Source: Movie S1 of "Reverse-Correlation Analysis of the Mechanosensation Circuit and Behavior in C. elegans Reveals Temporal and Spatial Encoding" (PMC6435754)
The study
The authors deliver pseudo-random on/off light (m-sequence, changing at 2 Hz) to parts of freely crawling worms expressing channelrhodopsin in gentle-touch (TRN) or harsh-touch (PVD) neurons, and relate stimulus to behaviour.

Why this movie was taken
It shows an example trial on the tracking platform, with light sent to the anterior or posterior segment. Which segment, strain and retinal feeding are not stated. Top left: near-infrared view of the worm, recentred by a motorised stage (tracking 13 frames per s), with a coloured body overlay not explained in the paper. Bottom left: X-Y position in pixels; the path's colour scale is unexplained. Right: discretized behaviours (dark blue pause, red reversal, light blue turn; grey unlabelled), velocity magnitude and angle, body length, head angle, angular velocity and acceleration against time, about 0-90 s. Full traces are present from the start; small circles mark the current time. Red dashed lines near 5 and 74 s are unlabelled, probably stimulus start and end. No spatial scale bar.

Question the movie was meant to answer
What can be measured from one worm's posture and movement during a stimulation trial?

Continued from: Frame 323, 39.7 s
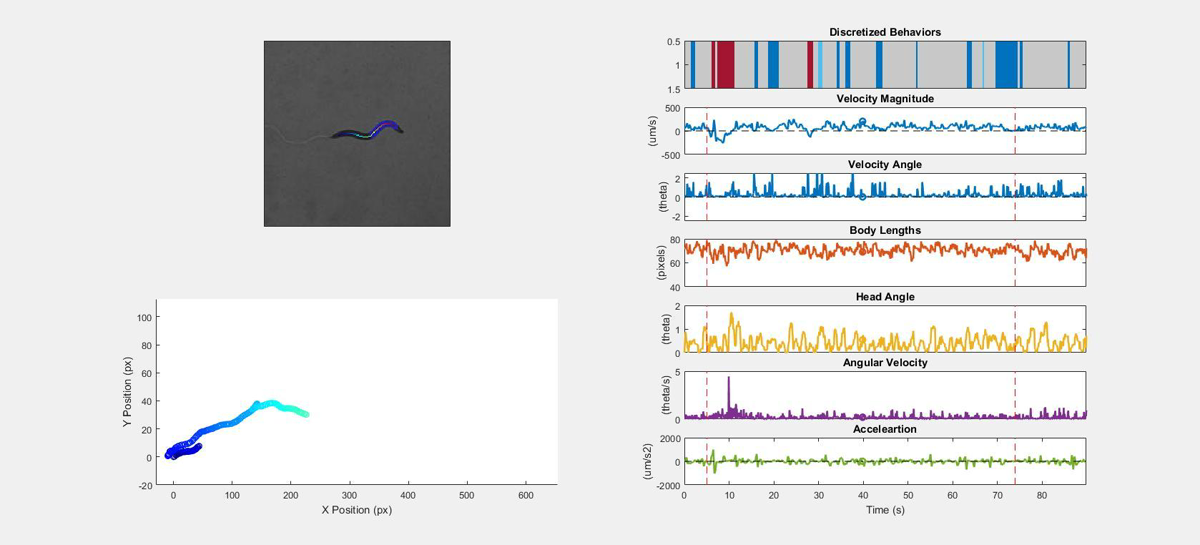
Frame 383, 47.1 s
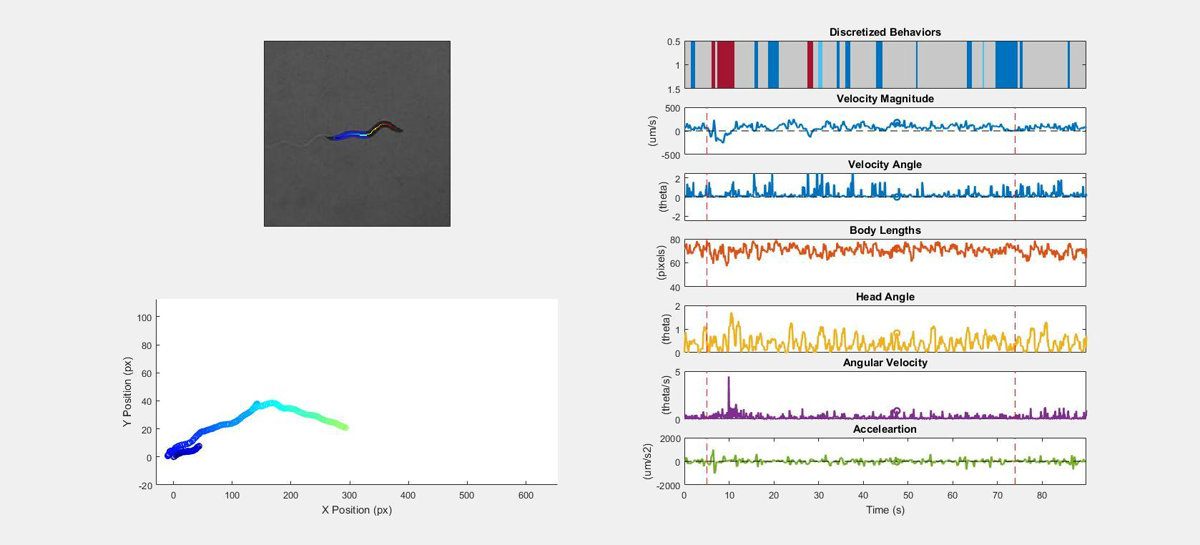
The worm keeps its new heading and crawls about one body length forward, through two undulation cycles separated by another slowdown without reversal. Its head swings from one side to the other and back by 43.4 s, then repeats the alternation by 47.1 s, each time leaving a fresh bend behind the head while older bends pass toward the tail. Each cycle carries the worm about half a body length, similar to the previous interval.

The pause scored near 43-44 s interrupts progress only partly: the path creeps ahead and the head recoils slowly, before velocity recovers to nearly +200 µm/s. As in earlier pauses, the head rhythm and B-type motor wave probably ran more slowly, with no visible handover to AVA.

Front and rear light together appears shortly before the pause, but also at 45.9 s, as the worm speeds up. This again argues against joint light having a fixed slowing effect, although the samples miss most light switches.

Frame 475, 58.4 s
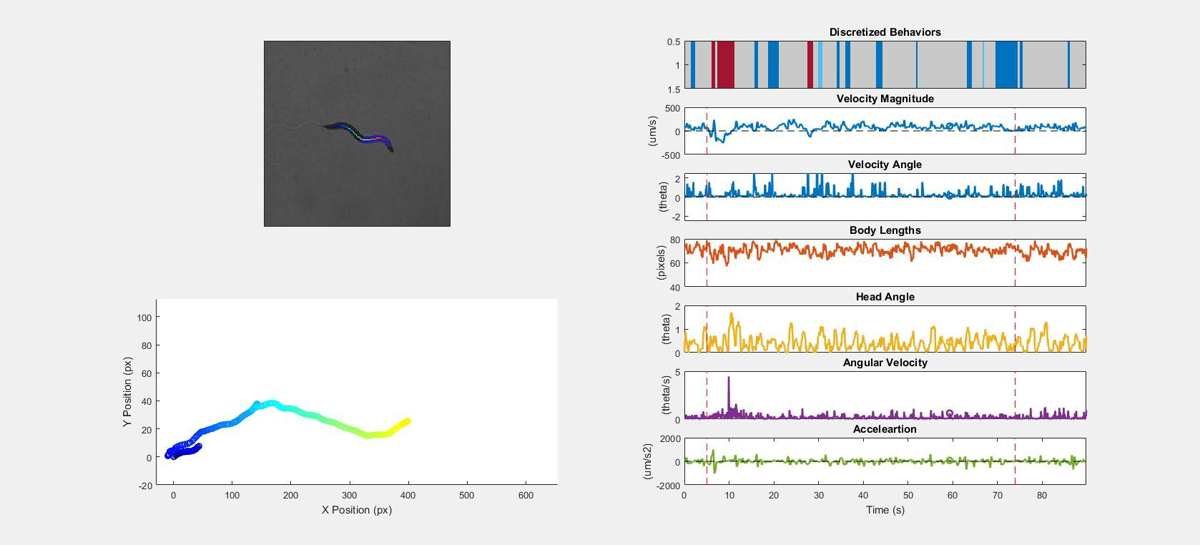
The worm now steers gradually off the heading it has held since the turn near 30 s, crawling about one and a half body lengths without a scored reversal or turn. It completes roughly three undulation cycles, its head alternating sides while bends pass tailward, again about half a body length per cycle. Only a very brief pause is scored near 52 s, so forward AVB and B-type drive probably stays dominant.

The path levels out by 52.8 s, and by 54.6 s the head has swung sharply toward the inside of the curve. As that bend moves back, the body axis ends up rotated about 25°, roughly matching the path's change once its stretched vertical axis is allowed for. Unequal left–right head swings would look different in a worm lying on its side, so the bias is probably dorsoventral, in head and neck muscle.

Samples show rear, front, joint and no light; the deepest head bend coincides with none. Spontaneous steering is plausible, though earlier light could contribute.

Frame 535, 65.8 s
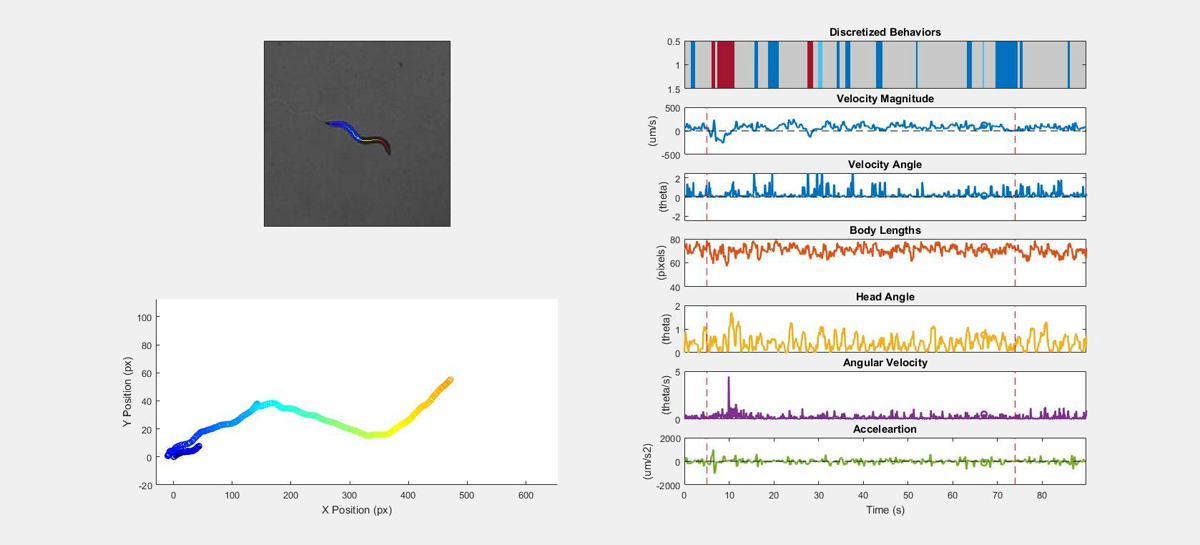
The worm holds the heading it took up in the last interval and crawls forward about one body length, keeping a regular undulation through one slowdown. Its head swings from one side to the other and back twice, and each bend passes tailward. Its posture at 58.4 s nearly recurs at 62.1 and 65.8 s, giving a cycle of about 3.9 s on the trial clock and about half a body length per cycle. This steadiness fits continued AVB and B-type drive.

The pause scored near 63-64 s barely interrupts progress: velocity dips to about +50 µm/s, but the path keeps lengthening, the head keeps swinging and the body wave loses only about a fifth of its speed. It is probably a dip in forward drive rather than arrest. By the end, the head has swung into another bend like those of the two previous cycles, and the heading has not visibly changed.

Rear and then joint light comes on as the slowdown begins, followed by front light, and the slowest part falls in the dark. Joint light could therefore have set off this dip, although similar light earlier coincided with acceleration.

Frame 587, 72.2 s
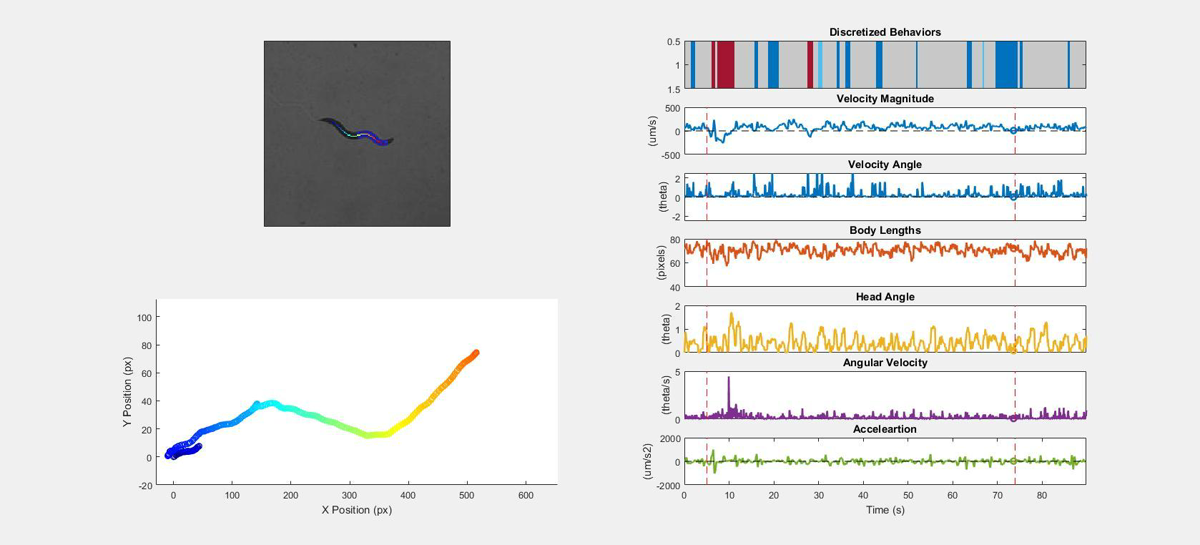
The worm enters the longest pause of the trial, scored from about 70 to 75 s, after a last fast stretch of forward crawling. The body wave slows from about 14% to 3% of body length per second, velocity sits near zero at the markers, and the path all but stops. The bends behind the neck nearly hold their shape, while the head still swings slowly from one side to the other. In other work, activating the RIS neuron halts crawling with the bends frozen [PMC6736843]; the near-held body here is compatible with that, while the moving head and creeping wave would equally fit a strong loss of AVB and B-type drive. No reversal is scored.

The head swing around the scored turn near 67 s leaves the heading essentially unchanged, which suggests a classifier flag for a rapid head swing rather than real reorientation.

Light runs rear, front, none, rear, joint for about two and a half seconds, then front. Speed is still above +100 µm/s when the joint light comes on and collapses within about a second, so joint light is a plausible trigger this time. Since other joint periods did not stop the worm, spontaneous slowing cannot be excluded.

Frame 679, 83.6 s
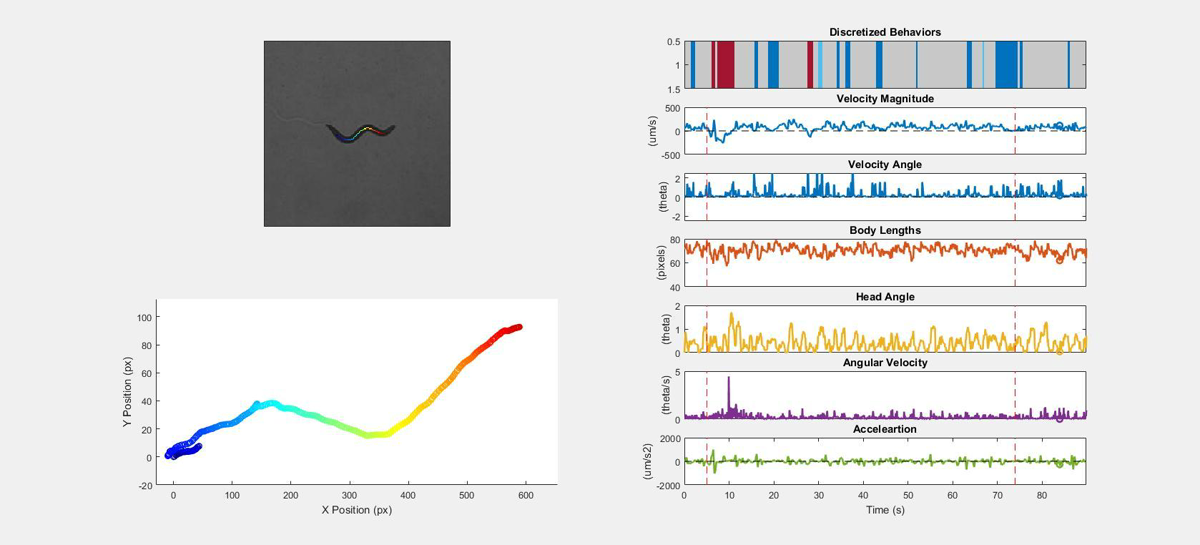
The worm emerges from its long pause, resumes forward crawling and steers gently, now probably without light. No overlay appears past the second dashed line, supporting its reading as the end of stimulation. The worm stays slow at first: it creeps less than half a body length by 77.9 s, with shallow rear bends. Its head then swings into a deep bend by 79.8 s, and speed nearly doubles as AVB and B-type drive probably recovers.

That bend travels to the rear body by 83.6 s, but head swings now repeat only about every 5 s, against about 3.9 s before the pause, so the faster rhythm has not returned. The worm's body axis and path both rotate roughly 15° toward the side of the head swing, with no scored turn, so this is probably asymmetric dorsoventral head and neck contraction.

The wave begins to pick up within about a second of the light ending, so loss of light might have released the worm from slowing. The recovery is gradual, though, and earlier pauses ended during stimulation, so spontaneous recovery is equally plausible. Steering without light shows that the worm does not need ongoing stimulation to change course.

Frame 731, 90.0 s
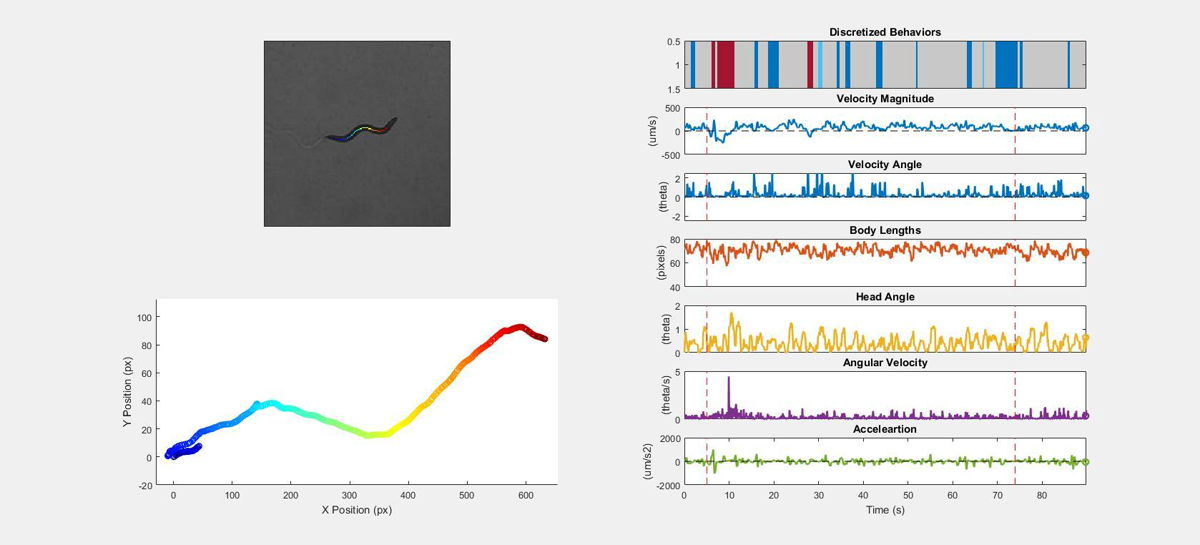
The worm ends the trial still crawling forward and still curving toward the side favoured in the last interval, with both path and body axis rotated roughly another 15-20°. Its head rises, curls to the opposite side by 86.8 s and rises again, while bends pass tailward and the rear bend becomes shallower. The matching head postures at 84.7 and 90.0 s give a cycle of about 5 s on the trial clock, so the slower rhythm persists. Advance is still about half a body length per cycle, so the worm slows mainly by cycling less often. The brief pause scored near 86 s fits slightly reduced B-type drive.

No light overlay appears, so pausing and steering need no ongoing stimulation. The only scored reversals fell during stimulation, but the unlit periods before and after stimulation total about 21 s, too short to attribute them to light. Posture and velocity measure each response; linking one to light requires many trials.

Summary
This worm crawls by passing dorsoventral bends along its body: head to tail drives it forward, tail to head drives it backward. Command interneurons (AVB/PVC forward, AVA/AVD/AVE backward) are known to choose the direction, but no neuron's activity is seen here. After baseline crawling, probable stimulation began near 5 s. Within about half a second of the first front light the worm reversed briefly, lurched forward, then backed steadily until about 11 s, at up to about −250 µm/s, before resuming forward crawling without an omega turn. A shorter reversal near 28 s, mostly in the dark, was followed by a scored turn near 30-31 s and a heading change of about 23°. Forward crawling then dominated, with slowdowns near 34, 36-37, 43-44 and 63-64 s, like the earlier ones near 16 and 19-21 s, and the longest pause from about 70 to 75 s. The worm steered gradually around 53-58 s. After stimulation probably ended near 74 s, it recovered forward speed, curved the opposite way and paused briefly near 86 s.

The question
The movie answers clearly what can be measured: midline posture, head bending, wave direction, apparent length, path, signed velocity, acceleration and scored pauses, reversals and turns. The 9.9 and 12.1 s frames show reversal and recovery; 27.1-35.3 s show reversal and reorientation; 58.4 and 83.6-90.0 s show steering. The measurements have limits: scored pauses can include creeping, the turn scored near 67 s left the heading unchanged, apparent length varies far more than the visible body, and velocity angle spikes at low speed. The behaviour bar also appears to run on frame count while the traces run on a clock, so the two can differ by up to about 1.5 s. The movie only partly relates behaviour to light. The front pattern is mostly the rear pattern repeated half a second later, so the two are not independent. Averaged over this trial, changes in wave speed after front, rear or joint light starts are no larger than with the light sequence shifted in time. The companion movie builds an acceleration filter from thousands of time points; one trial with an unknown strain cannot establish cause.

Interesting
First, the worm advances about half a body length per cycle whether a cycle takes about 3.9 or 5 s. It may change speed mainly through rhythm frequency, with little change in slip. I am moderately sure, from few cycles; midline phase analysis across many worms, with B-type calcium imaging, could test this.

Second, in the two longest pauses (19-21 and 70-75 s) the bends behind the neck almost stop while the head keeps swinging, whereas in shorter pauses the whole wave only slows. Head circuits may run on while body drive lapses. I am fairly sure of the movement, but the mechanism is a guess: RIS is known to freeze the bends when activated [PMC6736843], and weak AVB drive could also stall them. Imaging AVB, AVA and RIS during pauses, or silencing RIS, could separate these.

Third, the longer reversal barely changed heading, whereas the shorter one preceded a larger reorientation. Head-bend phase when backing ends may matter as well as reversal length. My confidence is low with two events; triggering reversals at defined phases, with and without SMD or RIV silencing, would test it.

